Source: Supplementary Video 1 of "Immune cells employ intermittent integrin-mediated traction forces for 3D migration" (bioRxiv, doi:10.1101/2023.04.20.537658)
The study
The authors film human immune cells inside three-dimensional fibrous matrices (human amniotic membrane tissue and reconstituted collagen gels) and ask how the cells move through them and how they interact mechanically with the surrounding fibres.

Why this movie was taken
It is part of the tissue experiments. Untreated NK92 cells (a human natural killer cell line) were stained with calcein and seeded on the extracellular matrix side of a piece of human amniotic membrane; a cell within that fibrous layer was then imaged at 37°C. Left panel: confocal reflection, in which matrix fibres appear bright (grey/white), with the NK92 cell as a red overlay (calcein stain). Right panel: transmission channel of the same field. Each frame is a single z-plane, one every 30 s; the printed clock (h:min:s) runs from 00:00:00 to 00:18:00, while the caption states 17 min 30 s. Scale bar 20 µm.

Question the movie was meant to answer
How does the NK92 cell behave over time in this tissue, in position and shape, and does the surrounding fibre network change around it or not?

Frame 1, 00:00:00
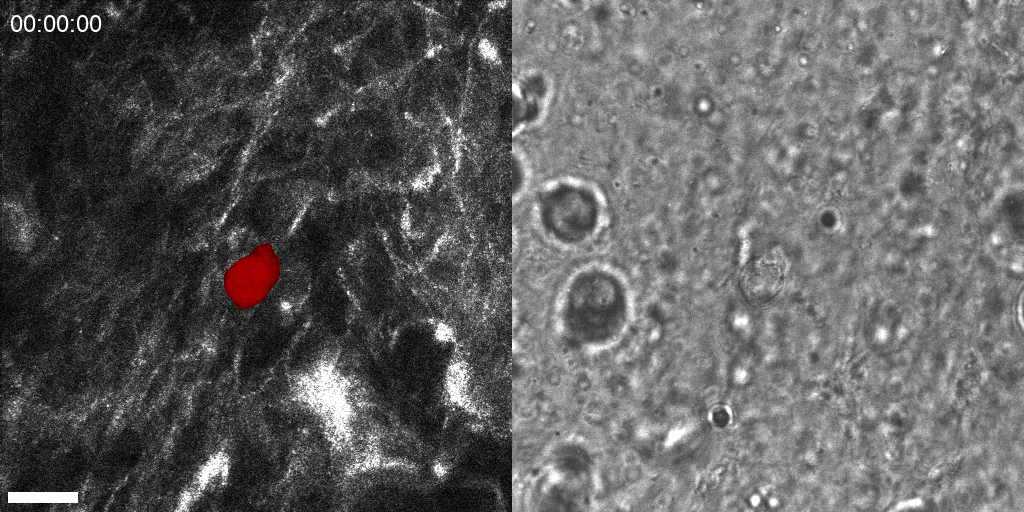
An NK92 cell, a human natural killer line, sits within the collagen-rich matrix of amniotic membrane. Natural killer cells search tissue for infected or tumour cells, so they must get through such meshes. In other 3D matrices, immune cells usually move in an amoeboid way: actin-driven protrusions or blebs advance the front, myosin contraction squeezes the body, and the stiff nucleus limits passage through narrow pores. They often adhere weakly and leave the matrix intact, but they could also grip fibres and pull, push them aside or digest them. Fibres serve here as built-in strain markers: recoverable displacement would suggest elastic loading, lasting displacement remodelling.

At the start the cell is compact and slightly elongated, roughly 13 by 19 µm, with one blunt, narrower bulge. This is mild polarity, possibly a young leading edge, but one frame cannot show direction. Its calcein signal suggests a live cell with an intact membrane. Nearby fibres run roughly along its long axis, between darker regions that may be pores, though reflection misses steeply tilted fibres. No fibres visibly converge on the cell, but without a cell-free reference, existing tension cannot be excluded. In transmission it looks granular; the rounder, darker, haloed cells nearby probably lie at other depths.

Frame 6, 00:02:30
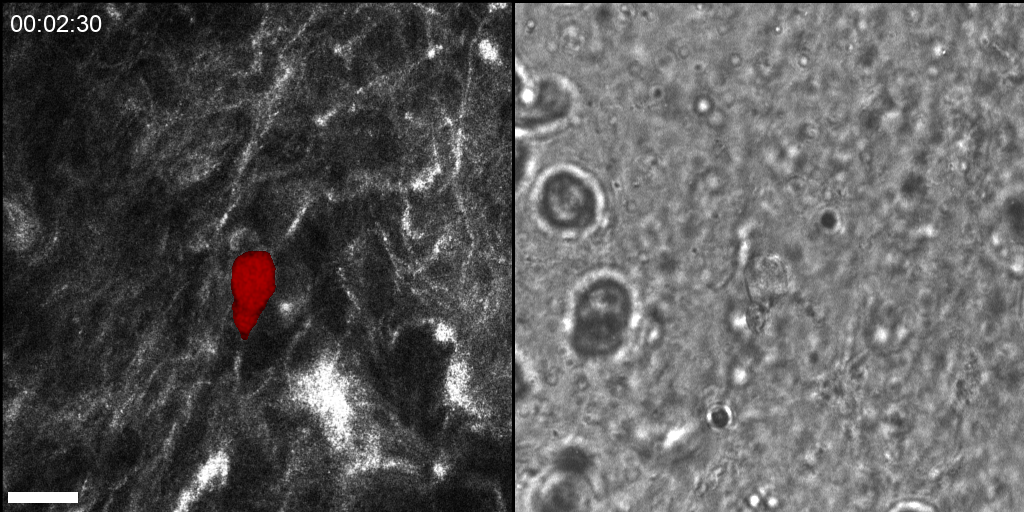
The NK92 cell breaks out of its compact state and commits to one protrusion, on the side opposite its initial bulge, so my suggestion that the bulge was a young leading edge looks wrong. For about 90 s the cell only reshapes in place. By 2:00 it sends out at least two short points. By 2:30 one has become a broad, tapering extension reaching roughly 9 µm past the earlier border, while the other is no longer distinct.

This looks like competition between protrusions, probably actin-driven, with the winner perhaps being the one that found an open path. It enters a darker gap roughly along the local fibre direction. The wide body has barely advanced, so this is mainly front extension; the nucleus probably still lies there.

Adjacent fibres keep their positions and spacing, with no visible pulling or pushing aside, though small or out-of-plane displacements would be missed. Neighbouring cells in transmission also change shape.

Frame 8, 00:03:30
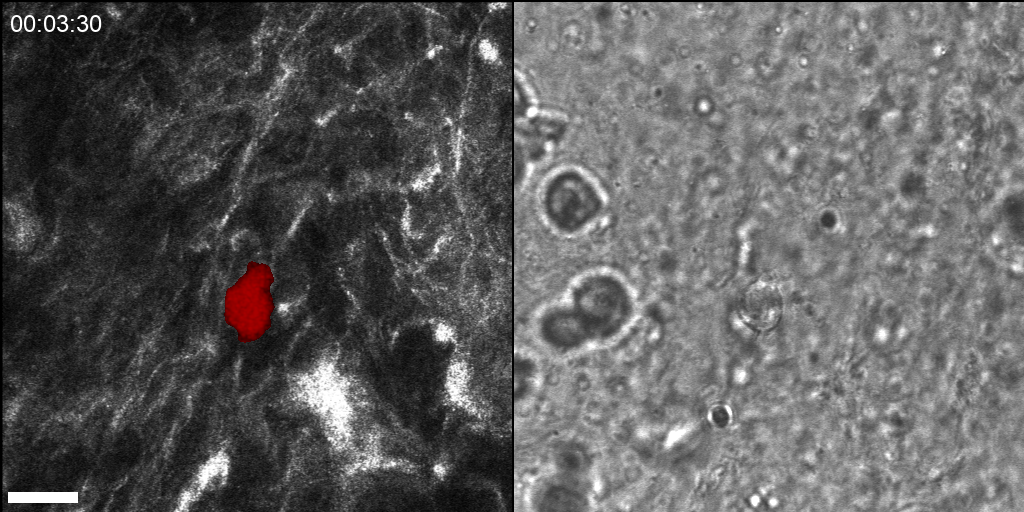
The NK92 cell now moves its body into the protrusion it made, completing the second half of an amoeboid step. The leading tip hardly advances, but the widest part of the cell shifts forward by about 7 µm in one minute. At 3:00 the cell is two-lobed with a shallow waist, and transmission shows an enlarging rounded contour on the front side. By 3:30 the front lobe is the main body and a narrow knob trails behind, while the rear edge has come forward only about 3 µm.

Contents therefore flow forward before the tail fully retracts. Rear myosin contraction probably drives this, and the waist may mark a narrow passage crossed by the nucleus, though neither is labelled. The knob resembles a uropod, the contractile rear of migrating lymphocytes.

Fibres and bright spots beside the waist and rear shift by no more than about 0.4 µm, if anything toward the cell. The cell therefore fits its shape to the gap without visibly widening it, and any pull is slight, at least in this plane. A neighbouring two-lobed profile also reshapes, but could be two cells.

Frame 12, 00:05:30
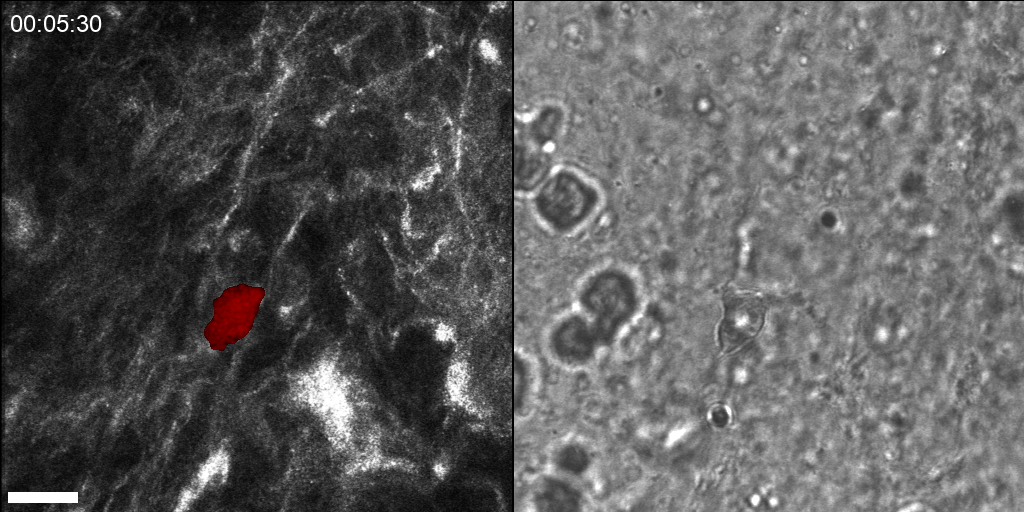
The NK92 cell keeps advancing slowly and turns sideways, with its rear now doing most of the catching up. Along its former axis its front gains only about 2–3 µm in two minutes. The rear holds until 4:30, then comes forward about 5 µm by 5:30, leaving the cell oblique to its former axis.

I called the previous body shift a completed step too early: by 4:00 the rear is broad again and the front is a narrow point. The knob also widens and disappears, so it was not a stable uropod. At 5:00 a side lobe appears and the front is blunt and rounded, perhaps a bleb. By 5:30 the cell has re-formed around a new leading direction, probably testing neighbouring spaces before myosin contraction brings up the rear.

Its angular corners and straight rear edge in transmission could mark brief adhesions or confinement by fibres. The first sign of load fits adhesion: the fibre just behind the cell and the adjacent bright spot creep about 0.6–0.9 µm the way the cell is going, while distant matrix stays within 0.1 µm. The evidence is weak, because a thin stretch of that fibre also becomes visible up to the cell's rear corner and could be merely uncovered.

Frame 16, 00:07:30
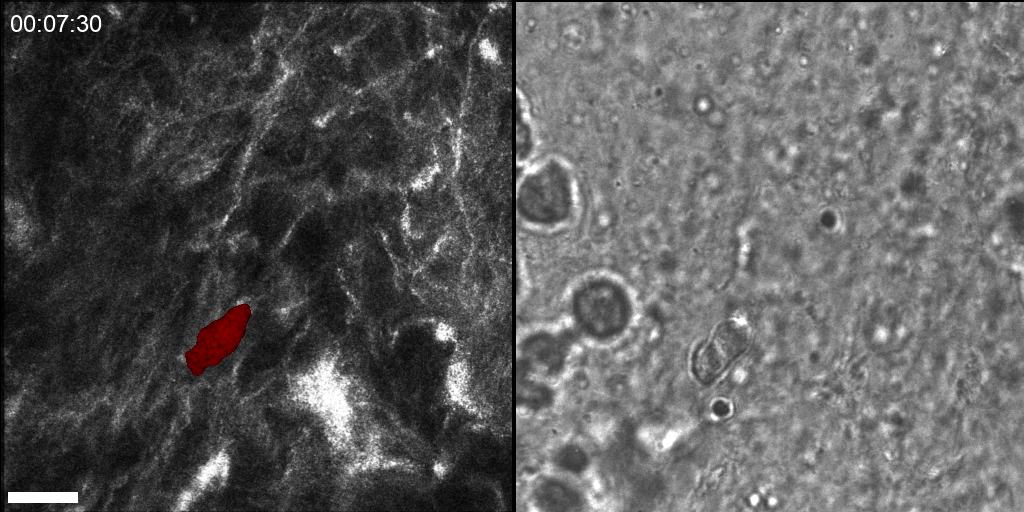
The NK92 cell glides along the local fibre direction and, from about 6:30, starts to pull on the matrix. After a slow start, front-led extension carries the leading end about 9 µm and the rear 6 µm in two minutes, and the cell slims from about 12 to 10 µm. By 7:00 a shallow waist returns, and by 7:30 a smooth, rounded lobe leads, perhaps pressed through a narrow place.

The matrix behind the cell shifts about 0.8 µm toward it in these two minutes, while distant matrix to one side stays within 0.1 µm. The fibre there dims and bends as it shifts, so it may also be drawn out of the plane. Ahead, a small round body lying at the end of a bright strand moves about 2.5 µm toward the cell between 6:00 and 7:30, before the cell reaches it; it is approaching, not being pushed away. Pulling from both ends suggests adhesions at front and rear loaded by actomyosin, although neither is labelled.

A bright granule seen through the cell stays put while the cell slides past, so not all nearby structures are coupled to it. The neighbouring two-lobed profile separates, so it was two cells.

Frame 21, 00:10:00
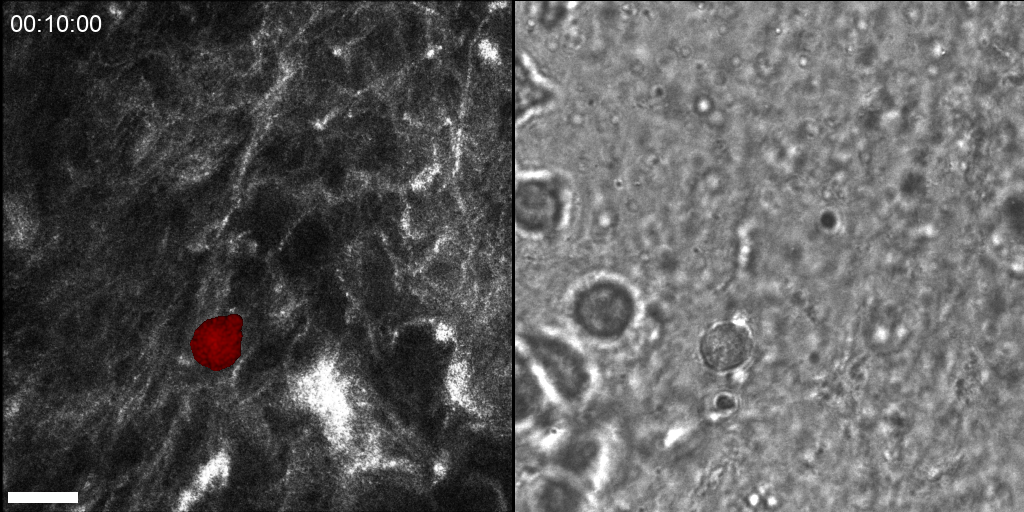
The NK92 cell stalls and hauls the surrounding fibres toward itself, a contractile phase rather than a simple pause. Matrix behind it, some 35 µm away, moves about another 1.2 µm toward the cell, reaching roughly 2.7 µm since the first minute. Matrix about 70 µm behind also shifts by about half a micrometre. Ahead and to one side, fibres move the opposite way, also toward the cell, by about 0.5 µm. Matrix across the cell's axis hardly moves, so the pull runs mainly along its former path. Most of it comes by 8:30, when the cell is at its slimmest; the fibre channel seems averaged over about three frames, which blurs the timing.

At 8:30 a thin, knob-tipped process probes ahead, but the body does not follow. The cell then draws in, rounding to about 15 µm by 10:00 with almost no net displacement. Actomyosin pulling through adhesions at both ends probably explains the convergence, and a narrow pore could be what halts the body. The fibres do not recoil as the cell rounds, so the load is still held or the network has partly set.

The small round body moves a further 1–2 µm toward the cell, about 4 µm in all, so it is being drawn in, not nudged. The neighbouring cells elongate and press together.

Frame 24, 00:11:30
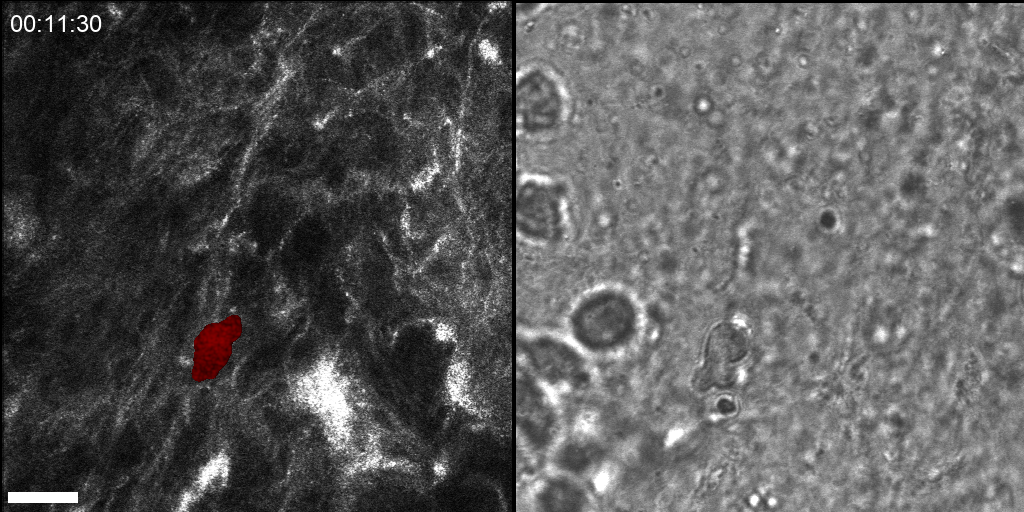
The NK92 cell repolarises after its pause, re-extending in roughly its earlier direction of travel, so the rounding was a reset rather than a lasting arrest. It is still nearly round at 10:30. By 11:00 it pushes a blunt lobe from the side away from the stationary granule, and by 11:30 it measures about 21 µm by 10 µm, with its front 3–6 µm beyond the rounded border.

Transmission shows the rounded main body still near the granule, with a paler extension beside and ahead of it. As at 2:30, the front therefore leads, probably by actin-driven protrusion, while the nucleus lags.

The corner by the granule persists and becomes a narrow rear knob as the cell stretches. This supports a residual contact there, though a tight pore could also hold it. The matrix is drawn in no further, but it does not relax either: fibres behind and ahead stay displaced toward the cell to within about 0.1–0.2 µm of where the pull left them. Held tension is the simpler reading while the cell remains there, with partial setting of the network the alternative. The small round body ahead slips back less than 1 µm.

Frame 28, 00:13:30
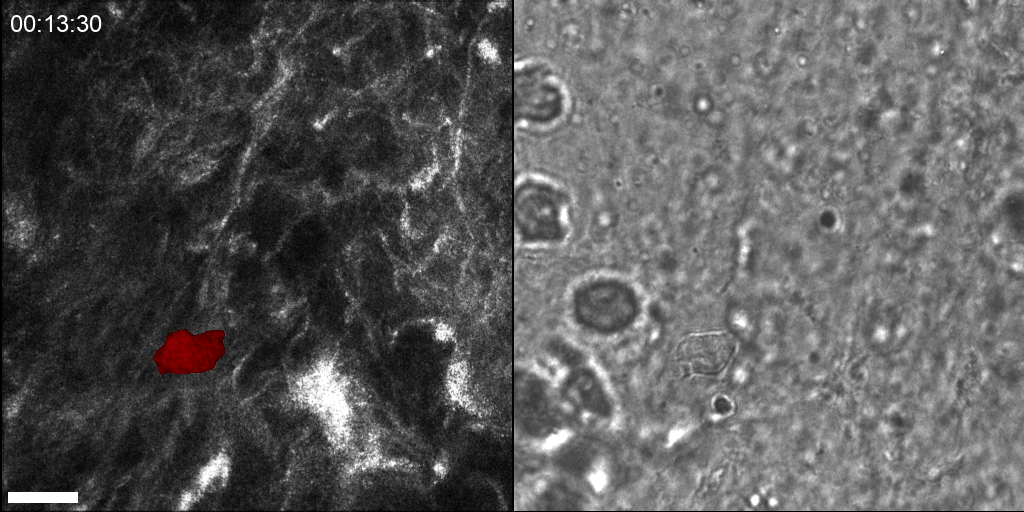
The NK92 cell abandons the lobe it had just extended and turns sharply sideways, so the repolarisation along its earlier path was brief. At 12:00 it becomes star-shaped, with several protrusions at once; its calcein appears in two pieces, but transmission shows one continuous cell, so thin or out-of-plane parts are the likelier explanation than division. By 12:30 the side lobe is broadening while another point still faces the small round body. That point shortens by 13:00, and by 13:30 the cell is about 20 µm long across its former axis, its new front about 11 µm farther sideways.

This again suggests competing actin-driven protrusions, perhaps with the way ahead blocked. The rear knob comes forward about 5 µm without dragging the granule, so any contact with the granule itself was probably weak.

The turn comes with a second, smaller pull. Fibres on the new front's side shift about 0.6 µm toward the cell and those behind by about 0.4 µm, on top of their earlier displacement, while distant matrix stays within 0.1–0.2 µm. The new protrusion may therefore grip fibres as well as fill space. The round body keeps its drawn-in position.

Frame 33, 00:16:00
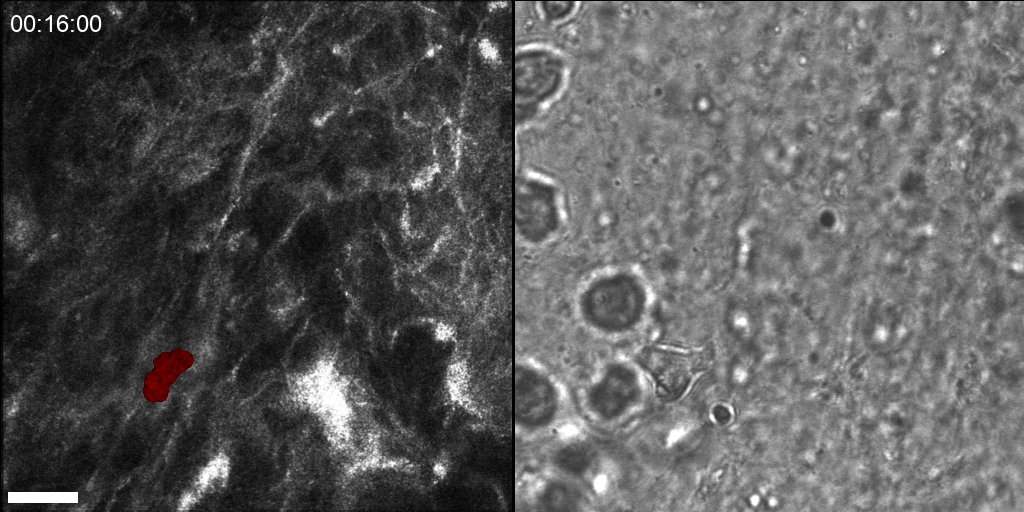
The NK92 cell turns its sideways move into an oblique advance, then lets go of the matrix as its tail comes free. By 14:00 the body is rounder, with a narrow tail. That tail tip stays put until 15:00 while the front extends, stretching the cell along the local fibres. Fibres ahead and behind are drawn in a little further and reach their largest displacement at about 14:30–15:00, roughly 1.7 µm ahead and 3.2 µm behind. The held tail was therefore probably an adhesion or snag under load.

Between 15:00 and 16:00 the rear comes forward about 5 µm and the fibres start to spring back. Those behind and ahead recover about 0.5 µm, and the matrix farther behind nearly all of its shift. The small round body returns about 2.6 µm toward its original place during the interval, fitting elastic recoil better than loose drift. The granule stays put throughout.

At 16:00 transmission shows a three-cornered cell, with a thin new arm reaching about 5 µm toward a neighbouring cell. The calcein overlay covers only part of this outline, which supports reading the earlier two pieces as one cell. Thin arms are probably testing paths again.

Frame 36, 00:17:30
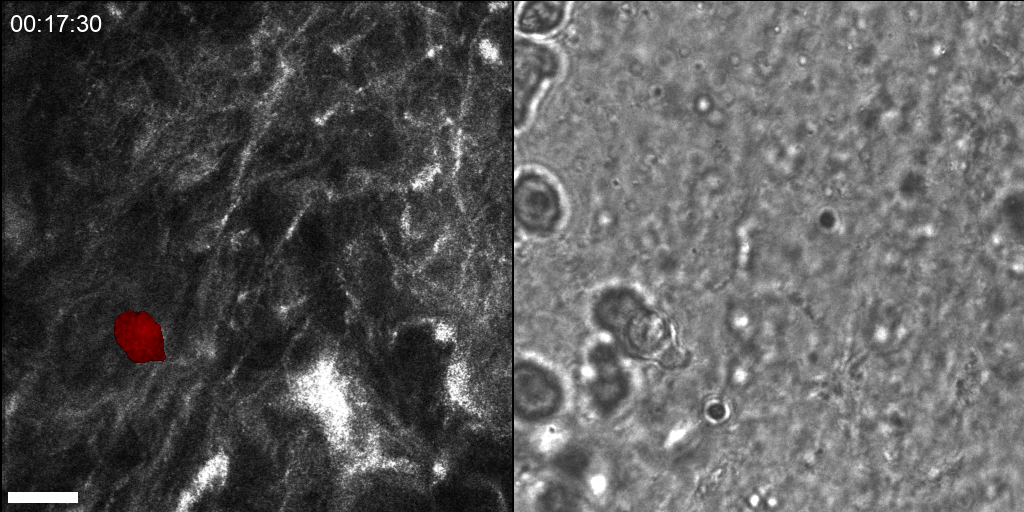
The NK92 cell resolves its branching by choosing the arm facing the neighbouring cell and drawing its body into it, moving obliquely across the local fibres. At 16:30 that arm extends while the opposite corners still hold, giving a bent, C-shaped calcein outline. Over the next 30 s the lower corner retracts about 8 µm and the contents fill the arm. By 17:30 the main body is round, about 14–15 µm. Its calcein centre moves about 13 µm in 90 s, the fastest stretch so far, though the overlay missed part of the cell at 16:00. The other corner survives as a shortening rear knob, so a former protrusion can become the tail.

The fibres keep recoiling as the cell leaves: matrix at the former pulling site moves back about 1 µm and fibres on the opposite side about 0.5 µm. The dimmed fibre there brightens again, as expected if it is returning to the plane. Release of the old grip thus coincides with the fast move and may have permitted it.

The cell now overlaps the neighbour, whose edge had stretched toward it, but different depths could mimic contact. The other neighbour constricts into two lobes. The small round body shifts 1–2 µm toward the cell's new position, perhaps a renewed weak pull.

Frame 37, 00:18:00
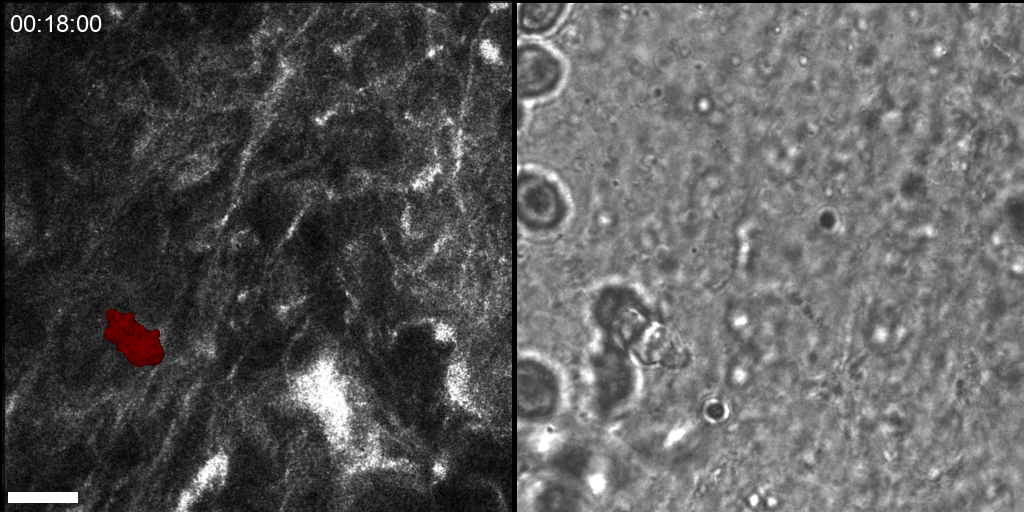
The NK92 cell re-extends instead of settling into the arm, pushing a front with several short points about 3–4 µm farther beneath or beside the neighbour while its rear holds. Calcein now outlines a cell about 21 µm by 11 µm rather than a near-round body, yet its centre shifts only about 2 µm, so this is stretching more than travel. Transmission shows two lobes meeting at a sharp boundary. This may be a narrow passage being squeezed through, probably with cortical contraction, although the overlapping neighbour's edge could create the same line. The rear knob, which I described as shortening, stays put and merges with a broad rear lobe.

The lower neighbour loses its constriction and presses against the upper one.

The fibres relax only another 0.1–0.2 µm in this half minute. Since their peak they have recovered more than half of their displacement beside the former pulling site, leaving roughly 1.4 µm behind and 0.6 µm ahead, and almost all of it farther back. Across the movie the cell alternates amoeboid-looking travel with a spell of strong pulling whose strain is largely recoverable. What remains could be incomplete recoil, lasting remodelling or fresh tension from the cell's new position.

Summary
The NK92 cell crosses the amniotic matrix by alternating amoeboid-like travel with a contractile phase in which it pulls the fibres toward itself. Actin probably drives its protrusions and myosin its contraction; neither is labelled. The cell is compact at 0:00, extends its first broad protrusion by 2:30 and shifts its body forward by 3:30, with fibres moving no more than about 0.4 µm. It turns by 5:30 and glides along the fibres. From about 6:30 matrix behind and ahead converges on it, mostly by 8:30, while the cell slims, stalls and then rounds up by 10:00. The displacement is held as it re-extends by 11:30, grows a little as it turns sideways by 13:30, and peaks at about 14:30–15:00. It then recoils as the tail frees and the cell makes its fastest move, into an arm facing a neighbour, by 17:30. At 18:00 it is elongated and overlaps that neighbour. Net displacement is roughly 38 µm, about 2 µm/min, along a turning path of about 70 µm.

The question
The movie answers the behaviour part clearly. The cell repeatedly elongates, rounds, branches and changes direction while travelling (0:00, 5:30, 10:00, 16:00, 18:00).

The fibre network does change around it. It is nearly still for the first three minutes. Matrix some 35 µm behind the cell then moves up to about 3 µm toward it, matrix about 70 µm behind by up to about 1 µm, and fibres ahead to one side about 1.7 µm the opposite way. Matrix across the axis hardly moved during the main pull, and distant matrix to one side stayed within about 0.2 µm. Convergence from two sides, followed by recoil, and stable sharpness elsewhere argue against drift or a field-wide focus shift. By 18:00 more than half of the displacement has recovered near the pulling site, so much of it is elastic; the rest may be lasting or still under tension. One plane, with fibre images apparently averaged over about three frames, cannot give the full 3D strain, the force or sharp timing, and cannot exclude degradation.

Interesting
1. The small round body moves about 4 µm toward the cell by 10:00, then is largely back by 16:00. It follows the fibre pull and recoil, so it probably rides on a strand the cell tugged. Confidence in the movement is high, in the coupling moderate. Volumetric imaging with embedded beads, before and after actomyosin or integrin inhibition, would test this.

2. The pull builds as the cell slims and stalls (6:30–10:00), and the fastest travel accompanies recoil (15:00–17:30). The cell may pull to get its bulk through a narrow pore, with release of its grip allowing the next run. Confidence is moderate for the sequence, low for the cause. Live myosin, adhesion and nuclear reporters with 3D pore maps, across many cells, could show whether confinement precedes pulling.

3. The cell's last turn carries it across the fibres to a neighbour (16:00–18:00). It could be attraction, contact or chance overlap at different depths. Confidence is low. Z-stacks, membrane labels and comparison with randomised tracks would separate these.

